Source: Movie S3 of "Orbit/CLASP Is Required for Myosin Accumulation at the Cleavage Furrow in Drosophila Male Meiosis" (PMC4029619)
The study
The authors film living primary spermatocytes from adult Drosophila melanogaster testes, spread under mineral oil, through the first meiotic division. They follow microtubules and components of the contractile ring, and test what controls the ring using drugs, RNAi and mutants.

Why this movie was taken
It belongs to the basic description of unperturbed cells; no drug, RNAi or mutation is mentioned for it. Green shows tubulin (microtubules) and red shows Sqh, the myosin II regulatory light chain. Colours are display colours: the movie caption says GFP-tubulin and mRFP-Sqh, but the figure legend says RFP-tubulin and GFP-Sqh, so which protein carried which tag is unsure. Single merged panel with several cells in view; wide-field fluorescence, the two channels captured in sequence. The methods give one image pair every 30 s; no clock or scale bar is visible in the frames supplied, and the real start and end times are not given.

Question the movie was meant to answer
Where is myosin II in the cell during meiotic division, does its distribution change over time, and how does it relate to the microtubules?

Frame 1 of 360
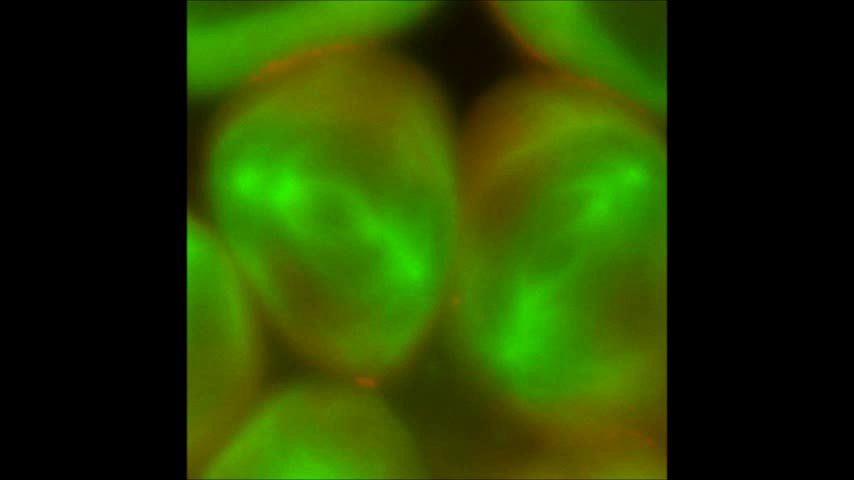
These primary spermatocytes are large germ cells dividing for the first time in meiosis. Each must separate its homologous chromosomes on a microtubule spindle and then pinch in two. In cytokinesis generally, spindle microtubules, especially those reaching the equatorial cortex, direct local Rho activation. Rho promotes actin assembly and phosphorylation of Sqh, the regulatory light chain that switches on myosin II, and the resulting actomyosin ring constricts. Tubulin here reports the spindle and Sqh reports the motor, so the movie can ask where myosin sits before the furrow forms, and when and where it gathers relative to the microtubules.

The two central cells have already built bipolar spindles, with tubulin concentrated at opposite poles and weaker between them, where the chromosomes (unlabelled) probably lie. Fainter microtubules curve around the spindle toward the cell periphery. Both cells remain rounded with no furrow, which fits metaphase or perhaps early anaphase I.

Myosin has not formed an equatorial band. Sqh is mostly diffuse in the cytoplasm, with thin patches along some cell borders and a small bright spot at the edge of the left cell. That spot may be a ring canal left from earlier incomplete divisions. Patches lying between touching cells cannot be assigned to one cell, and wide-field blur may hide weak cortical myosin.

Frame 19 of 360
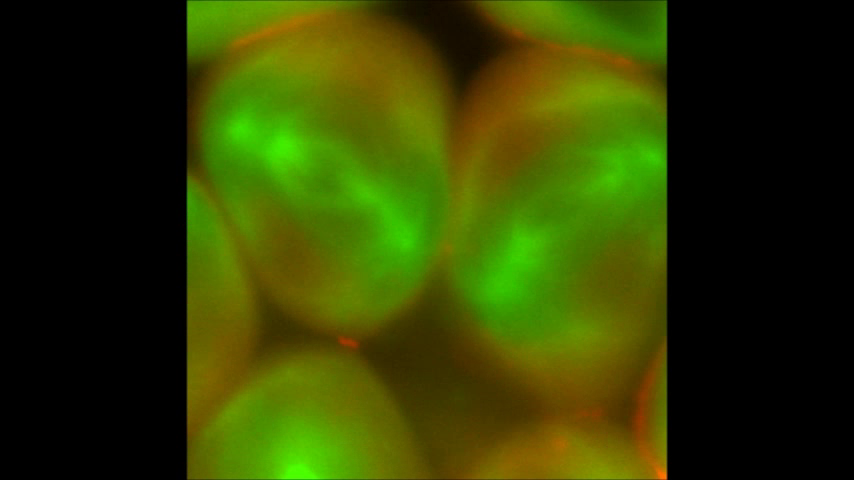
Both spermatocytes are still holding their bipolar spindles, and neither has begun to furrow. The poles lie about 5% further apart in the left cell and slightly closer in the right one, so there is no sign of the sustained elongation expected of anaphase B. Both spindle axes turn the same way, by about 6° in the left cell and roughly 15° in the right. A shared turn, with opposite small changes in apparent length, suits cells rolling and tilting under the oil better than astral microtubules pivoting each spindle separately.

Myosin still has no equatorial band, so assembling a spindle is evidently not enough to gather Sqh at the cortex. Recruitment probably waits for the drop in Cdk1 activity at anaphase, which in other cells permits equatorial Rho activation. The small Sqh-rich spot under the left cell persists and moves with the cells, which suits a stable ring canal better than a transient cluster. The curved Sqh line beside the right cell borders a neighbour brought into view by the shift, so it is not new recruitment.

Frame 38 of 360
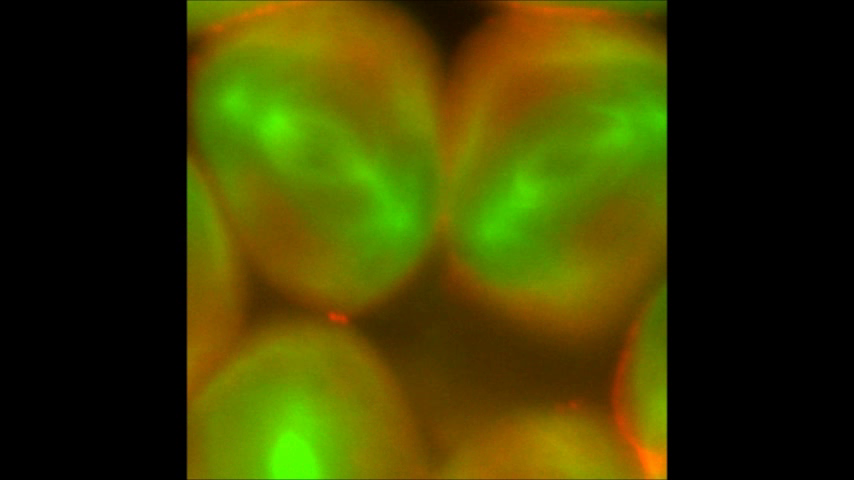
Both spermatocytes remain held at the bipolar-spindle stage. Pole-to-pole distance changes by only about 2% in each since the last view, though the left cell's poles are now 7% further apart than at the start, and neither cell has furrowed. Such slow creep could be a metaphase spindle still settling or a spindle tilting flatter, and is not convincing anaphase. The right spindle tilts a little further as the cells drift together, so rolling remains the simplest explanation for the turning.

The spindle's internal layout is now clearer. At several poles tubulin shows an outer and an inner focus. In these cells the nuclear envelope opens only near the poles, so each end has an outer pole, the centrosome with its aster in the cytoplasm, and an inner pole where microtubules inside the envelope converge (PMC5957430). Between the inner poles, microtubules bow around a tubulin-poor centre, where the unlabelled chromosomes probably sit. This suits metaphase, perhaps while bivalents finish attaching and the checkpoint delays anaphase.

Sqh looks stronger in the cytoplasm flanking both spindles, but it also rises in the gaps between cells. Altered focus or exposure therefore explains this better than recruitment. No sharp equatorial line has formed on either cortex, and the Sqh-rich spot below the left cell persists.

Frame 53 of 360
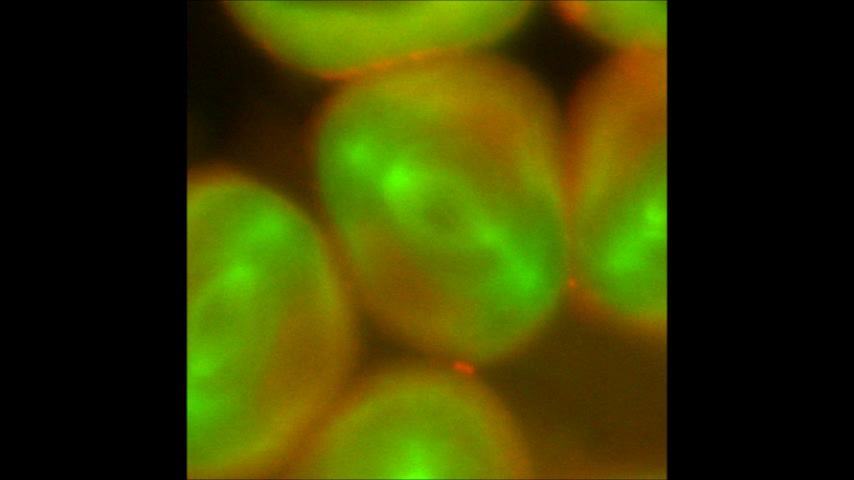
The spermatocytes have still not entered anaphase. In the cell followed from the start, now at the centre, the outer poles are about 3% further apart than at the last view and roughly 10% further than at the start. This gain has come in small steps while the group drifts and the spindle turns, so a spindle settling into metaphase or tilting flatter explains it better than anaphase. A neighbour brought in on the left has the same arrangement, with paired tubulin foci toward each end of a spindle enclosing a tubulin-poor middle. Three cells at one stage fits a cyst of sister spermatocytes that share cytoplasm and enter meiosis nearly together.

Myosin remains uncommitted to any division plane, and none of the three cells has a Sqh band at its equator. The Sqh-rich spot under the central cell is a short bar against the cell below, with the same length as before, and a smaller spot has sharpened where the central and right cells meet, probably by coming into focus. Both positions suit ring canals joining sister cells, better than new contractile rings.

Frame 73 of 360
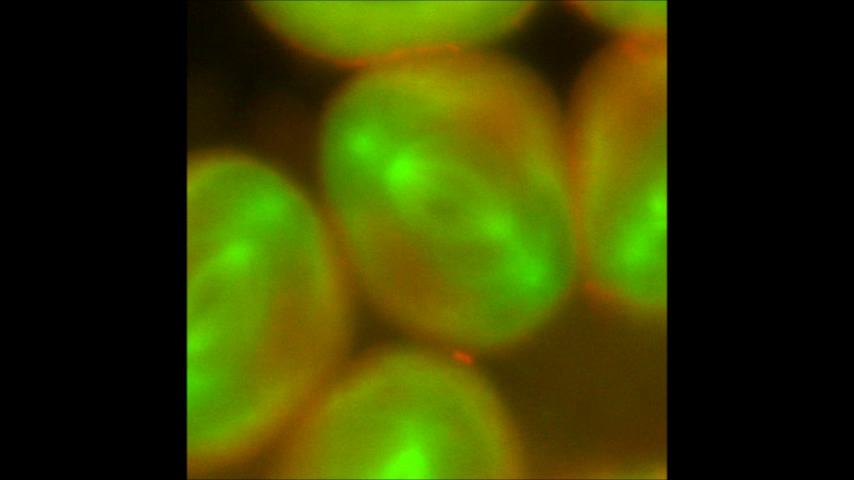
The spermatocytes still hold their metaphase-like spindles, and nothing yet marks the start of anaphase. In the central cell, the outer tubulin foci have separated by only 2-3% more and the inner pair by about 5%. Together with earlier steps the outer poles are now about 13% further apart than at the start, still without any sign of the steady separation of anaphase. The tubulin-poor centre has become less distinct, more likely from a small focus change than from chromosome movement.

Sqh remains diffuse, with no line on the cortex at any cell's equator. Its apparent excess on either side of the central spindle lies in the cytoplasm where tubulin is weak, so it may simply be a pool outside the dense microtubules rather than myosin gathering for a ring.

The Sqh bar below the central cell persists, still supporting a ring canal. The smaller spot beside the right cell has become hard to see as the cells shifted, so its identification as a ring canal is now less secure; it may have left focus or been a transient patch.

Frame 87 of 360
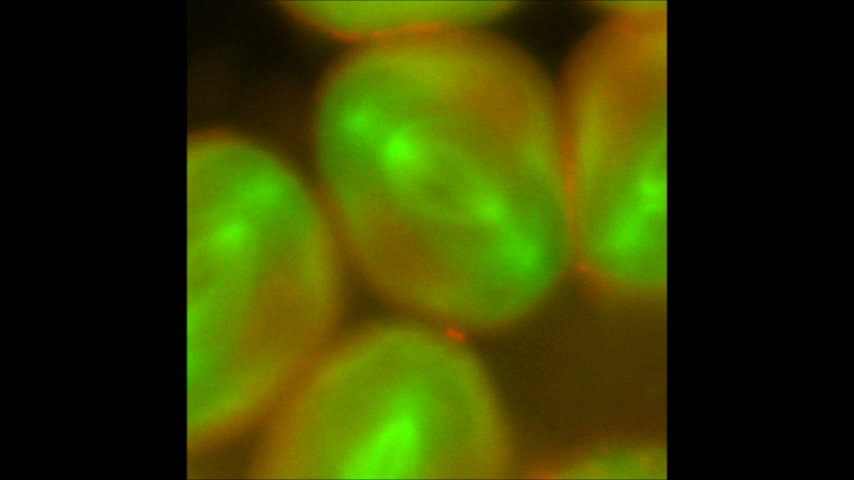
The spermatocytes are still holding a metaphase-like spindle. In the central cell, the outer and inner tubulin foci both keep their spacing to within about 1%. The gradual widening seen up to now has stopped without being reversed, as expected of a spindle that has reached, or tilted into, its full metaphase length rather than one beginning anaphase. The pause probably reflects balanced forces, with motors and microtubule turnover opposing each other while paired homologues hold the two halves together. The cell below brings more of a dense, tapered tubulin array into view as the group drifts, but with only one end visible its stage cannot be judged.

Sqh still forms no line at the central cell's equatorial cortex and remains diffuse beside the spindle. The Sqh bar beneath that cell travels with the cells unchanged, as a ring canal should. A small Sqh spot is again visible at the right cell's lower border; focus probably explains its changing sharpness, and its identity remains open.

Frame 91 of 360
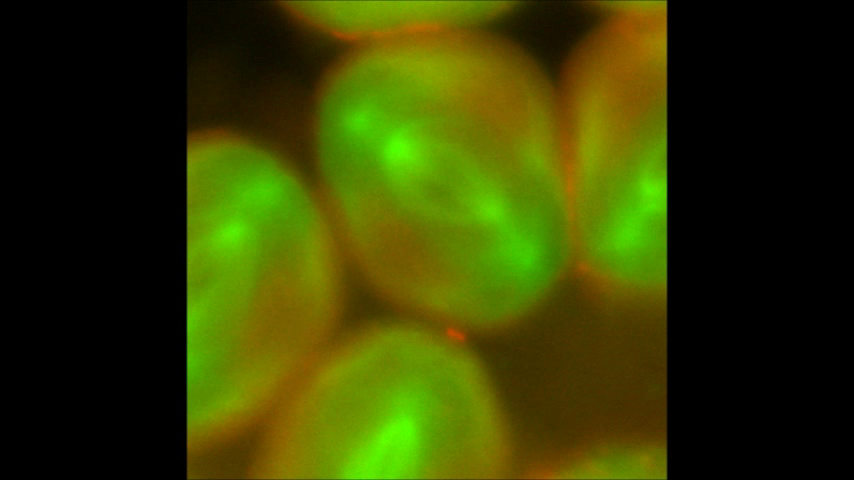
The spermatocytes have not visibly changed. The central cell keeps both pairs of tubulin foci at the same spacing around its tubulin-poor middle, so the spindle has not begun to elongate, and the cell has not furrowed. Sqh remains diffuse beside the spindle with no line at the equatorial cortex, and both the Sqh bar beneath this cell and the small spot by the right cell stay in place.

The match is so close that these frames may largely replay the same recorded image pair. This stillness therefore adds little support for the balanced-force explanation given earlier: individual microtubules and myosin molecules could be exchanging rapidly without altering the overall pattern. What can be said is that the cells are still in their metaphase-like state, with no contractile ring detectable.

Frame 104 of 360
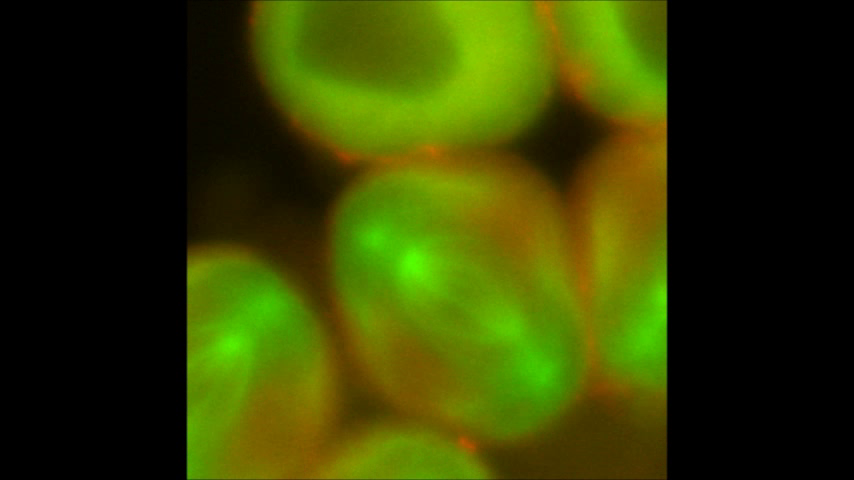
The central spermatocyte still has a metaphase-like spindle: its outer tubulin foci keep their spacing and the inner pair is only about 5% further apart, with the lower one too broad to place exactly, so sustained elongation has not begun. Its tubulin-poor middle is again less distinct, and fibres can be followed further between the poles, probably through a small focus change.

The drift reveals two neighbours at a different stage. Each has a large region that excludes tubulin, surrounded by evenly filled cytoplasm without a spindle. This suits intact nuclei in spermatocytes that have not yet entered division, perhaps from another cyst. Whole nuclei and spindles side by side show that the field is not synchronous, although the spindle-bearing cells may still be sisters.

Sqh forms thin patches around these non-dividing cells, even on a side facing open space. Cortical myosin patches therefore need no spindle, though enveloping somatic cyst cells could contribute some. The central cell still lacks an equatorial Sqh band, and the Sqh bar beneath it persists.

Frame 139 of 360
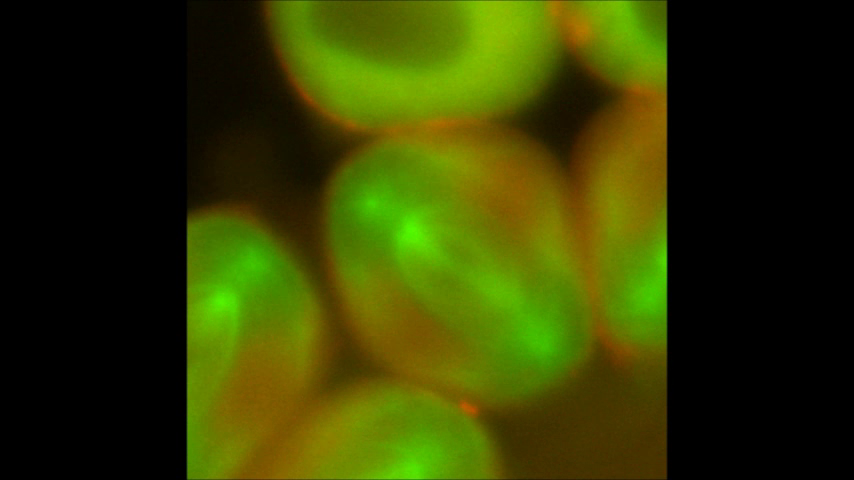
The central spermatocyte still holds its metaphase-like spindle. Its outer tubulin foci are only 2-3% further apart and the inner pair is, if anything, slightly closer, so anaphase elongation has not started. Fibres bowing around a tubulin-poor middle stand out again, which supports focus as the reason that region seemed to fill in earlier.

The cell below now shows a strong tubulin focus with fibres running from it, so it too has probably built a spindle. The Sqh bar persists where these two cells meet, and their similar stage strengthens the idea that it is a ring canal between sisters.

The non-dividing neighbour keeps its large tubulin-excluding nucleus, but Sqh along its free edge has changed from lumpy patches to a thinner, smoother line. Its cortex or an adhering cyst cell may have remodelled, though a focus shift could contribute. The central cell's equatorial cortex still has no Sqh band.

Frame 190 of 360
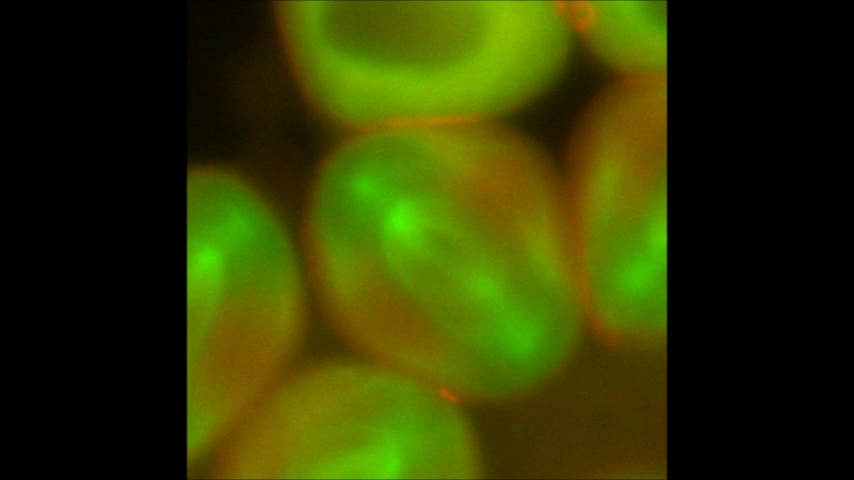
The central spermatocyte is still waiting before anaphase. Its outer tubulin foci are only 1-2% further apart, the inner pair keeps its spacing, and no furrow has begun. Its spindle has turned by about 5°, but the Sqh bar and the surrounding cells turn the same way. The group is therefore rotating together, and this turn gives no evidence of astral microtubules pivoting the spindle inside the cell.

Sqh now forms a thin, sharper line where the non-dividing cell meets the central one, while it has weakened along that cell's free edge. Cortical myosin may be shifting toward the contact, but a focus change could produce both effects, and either cell could own the line. It lies nearer one spindle pole than the equator, so it is not an early contractile ring.

Between the two non-dividing neighbours, Sqh resolves into a small loop, as expected of a ring canal viewed tilted or end-on. This makes it likely that those two are sisters.

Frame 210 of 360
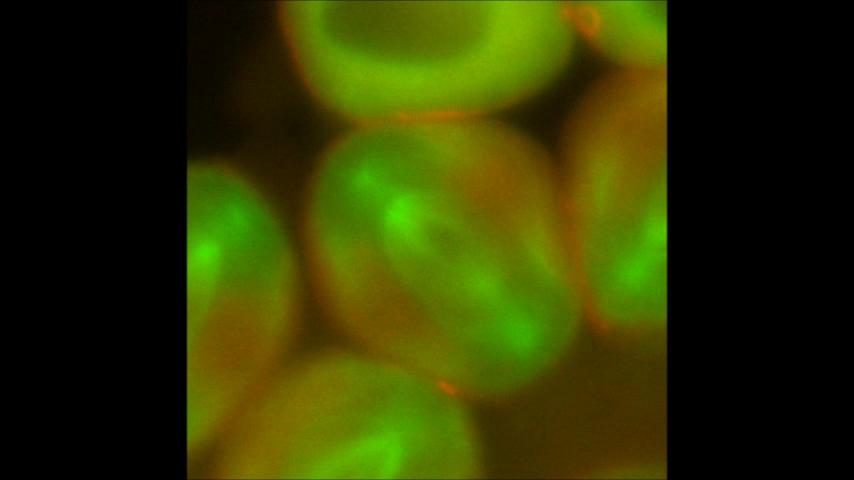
The central spermatocyte is still held in its metaphase-like state. Its outer tubulin foci keep their spacing to within about 1%, the inner pair has not separated, and no furrow has begun. A small tubulin-poor patch now stands out just inside one inner focus. It may be a bivalent excluding microtubules, seen as it moved or as focus changed, but without a DNA marker neither can be confirmed. In the cell below, fibres now outline a weaker interior, which strengthens the view that it too has built a spindle.

Sqh remains diffuse beside the central spindle, with no equatorial line. At the contact with the non-dividing cell, the Sqh line has become less even and carries a small spot. Sqh also remains along that cell's free edge, so a shift of myosin toward the contact is less convincing than a focus change. The loop between the non-dividing neighbours now has a clearer hollow centre, strengthening its reading as a ring canal.

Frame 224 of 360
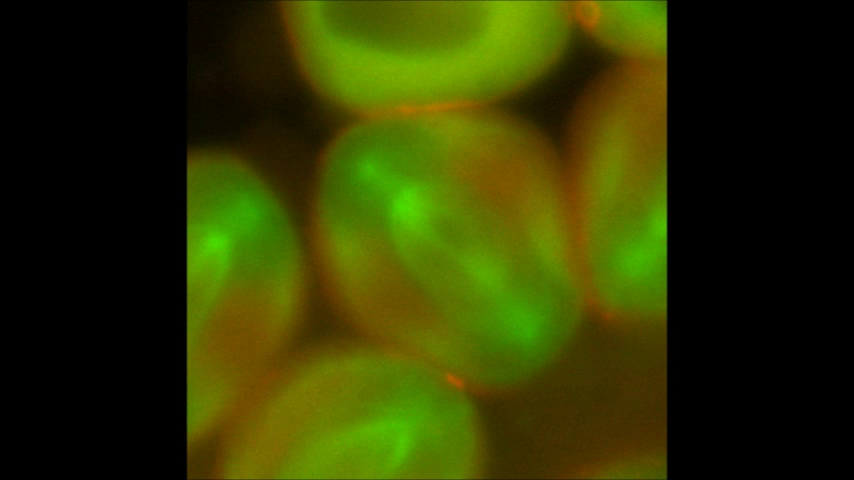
The central spermatocyte still has not entered anaphase. Both its outer and inner tubulin foci keep their spacing to within about 2%, and its outline has not furrowed. The tubulin-poor patch beside one inner focus has blurred away. A bivalent may have moved, but a slight focus change is enough to explain this, so the patch is weak evidence for a chromosome.

In the cell below, tubulin now resolves into bundles converging on a sharp apex and diverging around a weaker interior. This is the arrangement expected of a spindle pole, and it further supports a spindle-stage cell, although its other pole is out of view.

Myosin still has no equatorial band in the central cell. Sqh at the contact with the non-dividing neighbour again looks smoother and more continuous, so the earlier unevenness was probably focus rather than remodelling. The Sqh bar and the hollow loop move with their cells unchanged, as stable ring canals should.

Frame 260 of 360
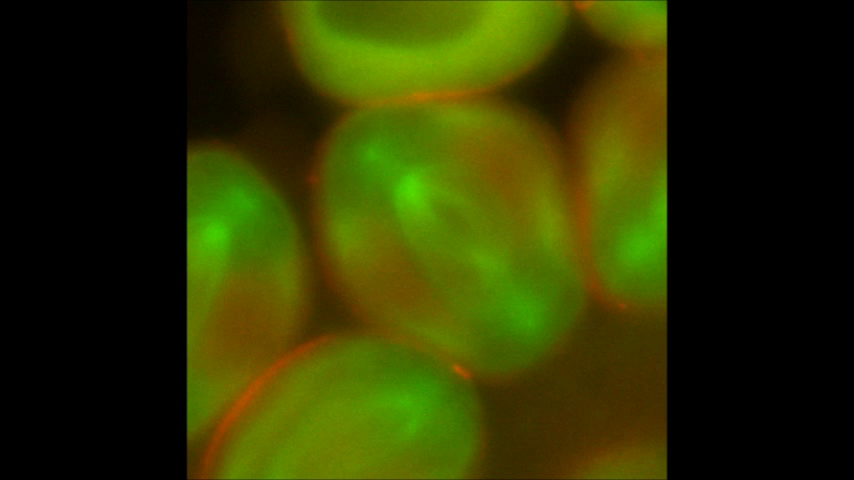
Myosin has become much more prominent along one flank of the lower spermatocyte, the largest change in Sqh so far. An arc first appears faintly where this cell faces its left neighbour, then strengthens into a long, continuous line. The cell may be recruiting myosin to its cortex as it approaches anaphase. However, the arc is one-sided, the spindle equator cannot be placed with its second pole out of view, and the neighbour's cortex or a cyst cell could contribute. The lower spindle apex blurs meanwhile, so a focus change may also have revealed existing myosin. It cannot yet be called a contractile ring.

The central spermatocyte remains before anaphase: its outer tubulin foci keep their spacing to about 1%, and it has neither furrow nor equatorial Sqh band. The tubulin-poor patch beside one inner focus has returned, bordered by a curved fibre. Its recurrence in the same place makes a bivalent more plausible than the last note allowed.

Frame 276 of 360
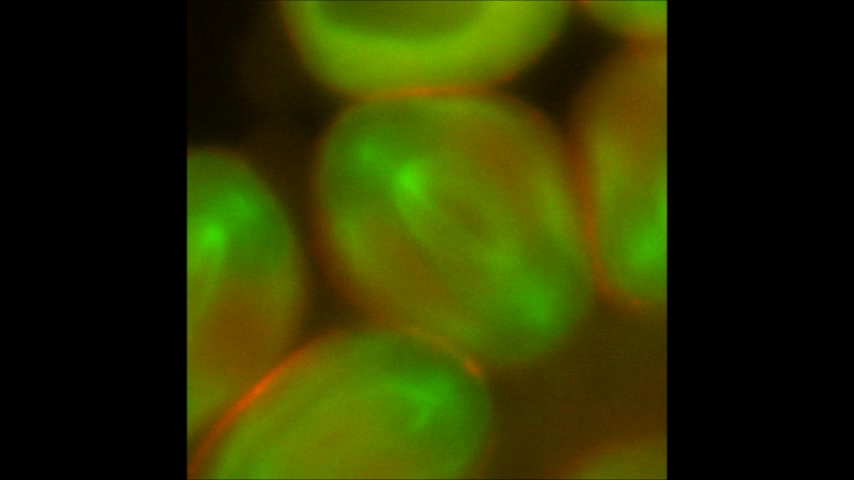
The central spermatocyte is probably starting anaphase. Its outer tubulin foci are about 3% further apart after several views in which they varied by only about 1%, and the inner pair has separated by roughly 17%, though its lower member is diffuse. A second change supports this: until now the cytoplasm on each side of the spindle equator was poor in tubulin, a gap between the two asters' peripheral fibres, and tubulin has begun to fill that gap on both flanks. Astral microtubules are probably extending into the equatorial zone, as peripheral astral microtubules do in spermatocyte anaphase (PMC8870657). A small tilt could contribute, so the onset is likely rather than proven. The outline has not furrowed, and Sqh near the equator is only a blurred rim.

Myosin remains concentrated along the lower spermatocyte's flank and is now uneven, with the brightest Sqh in a short segment beside the spindle fibres rather than at the visible pole. That flank also looks straighter. Local recruitment and tension could explain both, but so could pressure from the left neighbour. The spindle apex has sharpened while the Sqh arc persists, so the focus explanation offered earlier is weaker. Without the second pole or matching Sqh on the opposite flank, it is still not demonstrably a contractile ring.

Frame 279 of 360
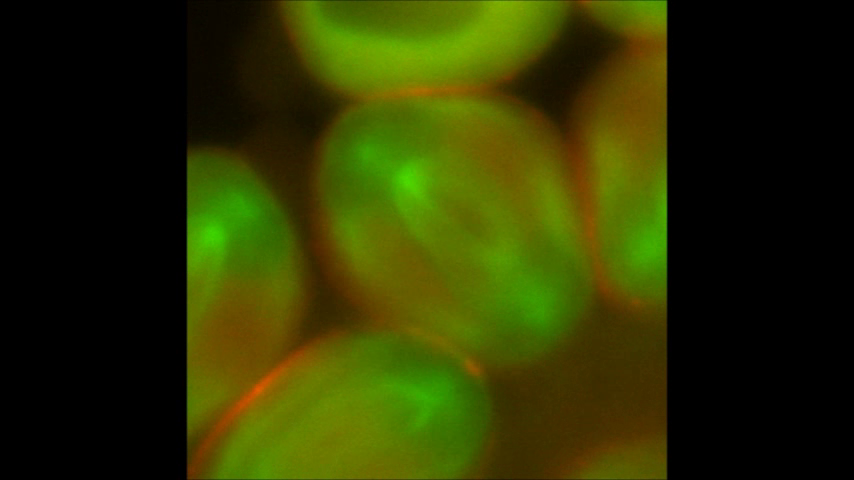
The spermatocytes have not visibly changed. In the central cell, both pairs of tubulin foci keep the spacing they had just reached, so the possible onset of anaphase is neither confirmed nor ruled out. The match is close enough that these frames probably repeat a single recorded image pair, so the stillness does not show that elongation has stalled.

Myosin also keeps its pattern. The lower cell's flank retains its uneven Sqh arc, and the central cell has only its blurred rim, with no sharp equatorial line. The Sqh band between the central and right cells continues around the right cell's rounded end, beyond the contact. Much of it therefore probably belongs to the right cell's cortex or a covering cyst cell, and it should not be taken as the central cell's contractile ring.

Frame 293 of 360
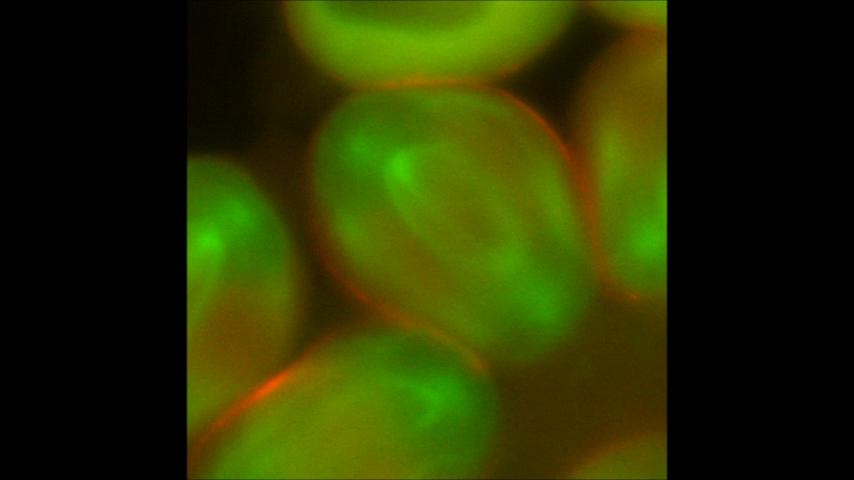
The central spermatocyte is entering anaphase and recruiting myosin to its equatorial cortex. Sqh has sharpened into lines on both flanks, roughly level with the spindle middle. One runs along the shoulder facing open space and the other along the opposite side, partly beyond the contact with the lower cell. Sqh stays faint at the cortex by the upper pole and undetectable by the lower one. A focus change may help, but this two-sided pattern is the first good candidate for a contractile ring here. It is still broad, and the cell has not furrowed.

The spindle supports this timing: its outer tubulin foci are about 5-6% further apart again, some 9% beyond their long plateau, and the inner pair has separated by a further 20%. Tubulin beside the spindle now bridges the equator more fully on both flanks, having started to do so before the paired Sqh lines could be seen. The Sqh excess in that flanking cytoplasm has meanwhile evened out, as expected if fibres spread into it, although some of this pool may also have moved to the cortex. Falling Cdk1 activity probably permits local Rho activation where microtubules reach the cortex, which recruits myosin before constriction.

The lower cell's Sqh has become brighter and thicker in a shorter segment, suggesting that its myosin is concentrating too.

